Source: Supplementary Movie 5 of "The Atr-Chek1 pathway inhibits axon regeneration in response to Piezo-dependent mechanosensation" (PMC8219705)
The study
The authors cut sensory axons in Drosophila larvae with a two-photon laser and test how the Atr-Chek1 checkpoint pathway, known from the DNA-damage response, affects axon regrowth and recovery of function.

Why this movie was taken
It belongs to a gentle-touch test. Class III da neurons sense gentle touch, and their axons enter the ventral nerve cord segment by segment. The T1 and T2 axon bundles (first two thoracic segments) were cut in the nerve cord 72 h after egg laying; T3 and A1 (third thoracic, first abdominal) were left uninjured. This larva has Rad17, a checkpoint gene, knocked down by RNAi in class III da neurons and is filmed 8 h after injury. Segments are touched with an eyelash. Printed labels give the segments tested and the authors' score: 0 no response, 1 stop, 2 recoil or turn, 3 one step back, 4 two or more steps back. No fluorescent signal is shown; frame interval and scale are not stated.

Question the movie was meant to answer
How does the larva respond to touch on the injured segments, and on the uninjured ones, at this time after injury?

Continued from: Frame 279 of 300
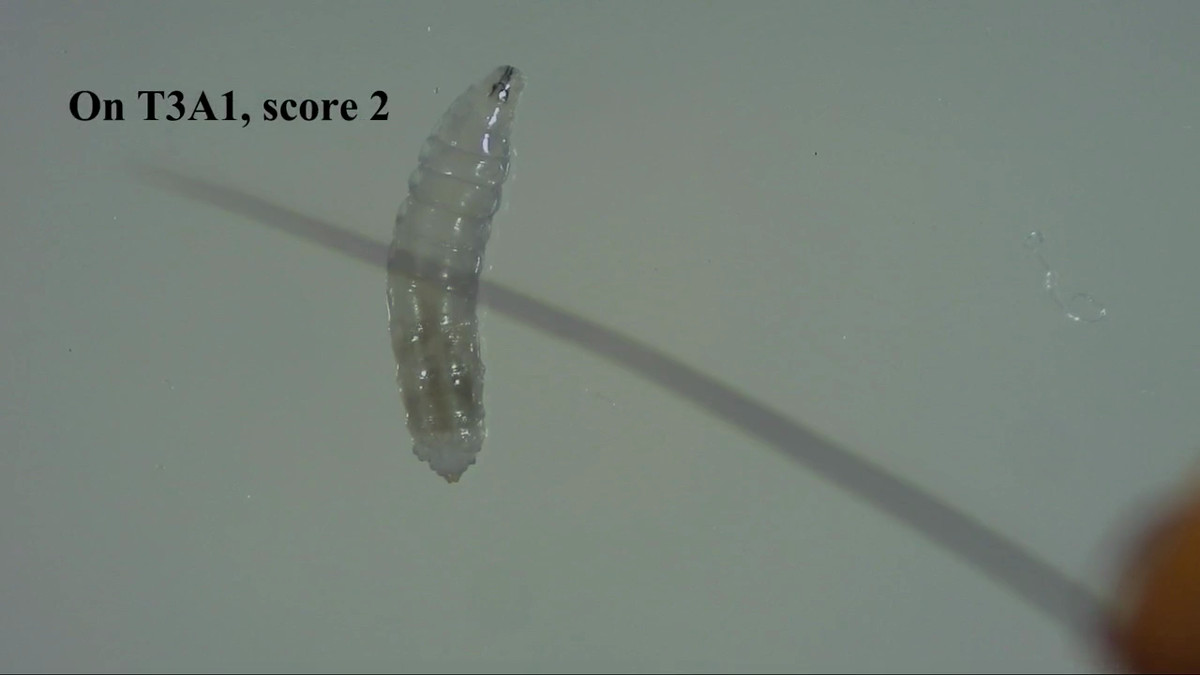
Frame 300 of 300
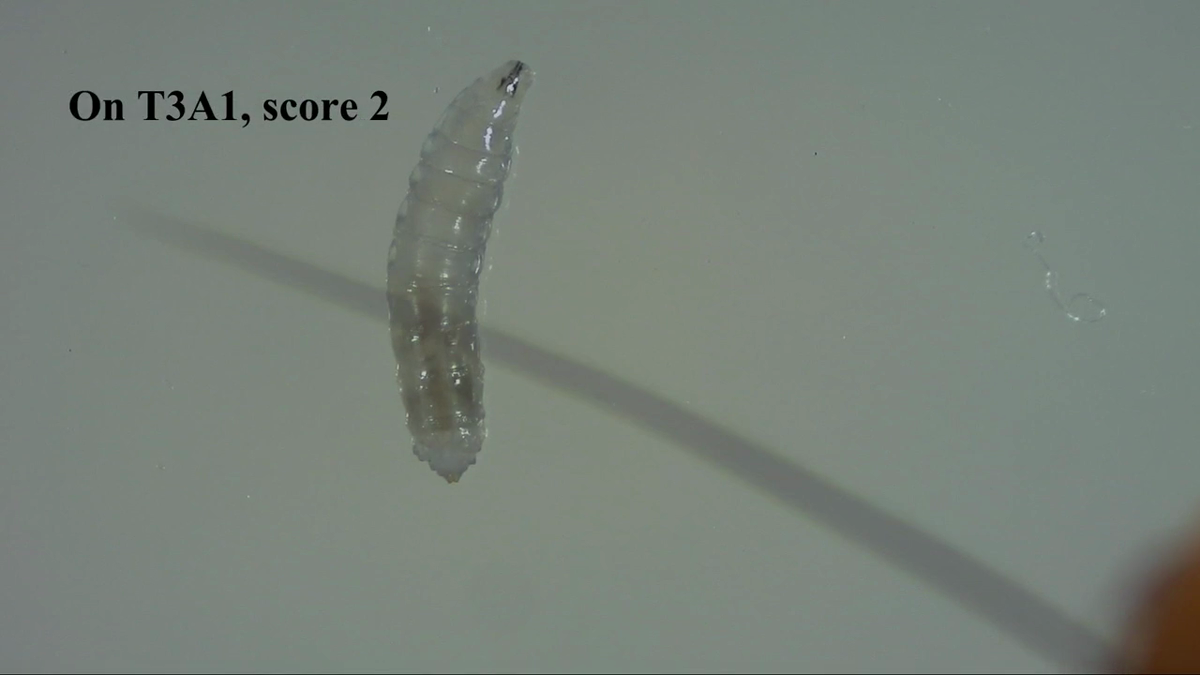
The larva ends the trial still turned away, with its head swinging slowly further and no retreat begun. The mouth hooks shift gradually by about another 2% of a body length toward the same side and the head tip reaches forward by about 1%, so the pauses in the single-frame notes were only too short to show this movement. The front longitudinal muscles probably remain unevenly contracted. The tail and mid-body folds stay put, so no crawling wave has restarted in either direction, consistent with a score of 2.

The blurred hair slides about 12% tailward without dragging the skin, making new T3/A1 input unlikely; persistent circuit output or head exploration could explain the turning.

Across both trials, this larva crawled on through the T1/T2 trial, where contact beyond the head–T1 boundary was never certain, but interrupted its wave, recoiled and turned in the T3/A1 trial. That fits loss of class III input at the cut, with the uninjured arc working despite Rad17 knockdown. At 8 h this is an injury baseline; whether knockdown aids regrowth needs later tests and controls.

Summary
Class III da neurons in the skin normally turn gentle touch into spikes, which their axons carry into the ventral nerve cord. There, interneurons and motor neurons can halt crawling and trigger avoidance. Times are frame numbers, as the interval is unstated.

In the T1/T2 trial (frames 1–121), the larva kept crawling. Head and tail moved together, then stayed almost still while contraction probably passed through the middle segments. It passed its head under the hair without recoil, turn or backward step. This fits spikes from thoracic skin failing to reach their cord targets past the cut.

In the T3/A1 trial (from frame 122), one wave reached the head at about 134–142 and the next at about 188–196, while the hair was blurred and probably above the skin. A third wave was still travelling forward when the hair, sharp since about frame 218, brushed headward near T3. The larva then broke off: from frame 232 its head pulled back in one recoil of about 14% of a body length, complete by 238, and swung sideways. The head kept turning and slowly re-extended to frame 300, while the tail stayed nearly in place. Central circuits and muscles could therefore still produce avoidance.

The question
The larva showed no avoidance on the injured segments (score 0, frames 1–121) and a recoil plus turn on the uninjured ones (score 2, frames 232–300; bend clear at 248 and 300). The movie answers partly. The T3/A1 response is clear. The T1/T2 result is weaker: contact was never certain, the hair reached only about the head–T1 boundary, T2 was probably not tested, and compression at about frames 29–56 could hide a brief stop. In the authors' companion movies the hair crosses much the same head region on T1/T2; a wild-type larva at 8 h also scores 0 there, whereas a Rad17 RNAi larva at 48 h scores 2. The pattern fits a sensory deficit from the cut, with sensing preserved elsewhere despite Rad17 RNAi. Single larvae cannot show how much Rad17 affects recovery; that needs group scores for both genotypes.

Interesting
First, the head keeps turning after the hair has probably lifted (frames 244–300). Larvae touched on front segments typically withdraw, hesitate and swing the head before choosing a new direction (PMC3514245), so this may be that search; persistent cord activity after the touch is the related possibility. I am confident of the movement, not its cause. Calcium imaging of premotor interneurons after brief optogenetic class III activation could separate these.

Second, the recoil cuts into a running wave (frames 218–238). The contraction had come to about 40% of the way back when the head retracted instead of extending. Touch near T3 may block the wave as it nears the touched segments, or the moment may simply reflect when the hair brushed the skin. I am confident of the interruption, with low confidence in any gating by stride phase. Force-monitored touches or light pulses delivered at set stride phases would test it.

Third, the dark gut contents move forward about twice as far as the tail or more as the head extends (frames 134–139 and 188–194), and the tail catches up later. Tail contraction may push the viscera ahead of the body-wall wave; other work describes a piston phase in which head and tail move together (PMC9199175). I am fairly sure of the shift. Tracking fluorescently labelled gut and body wall together would test the timing.

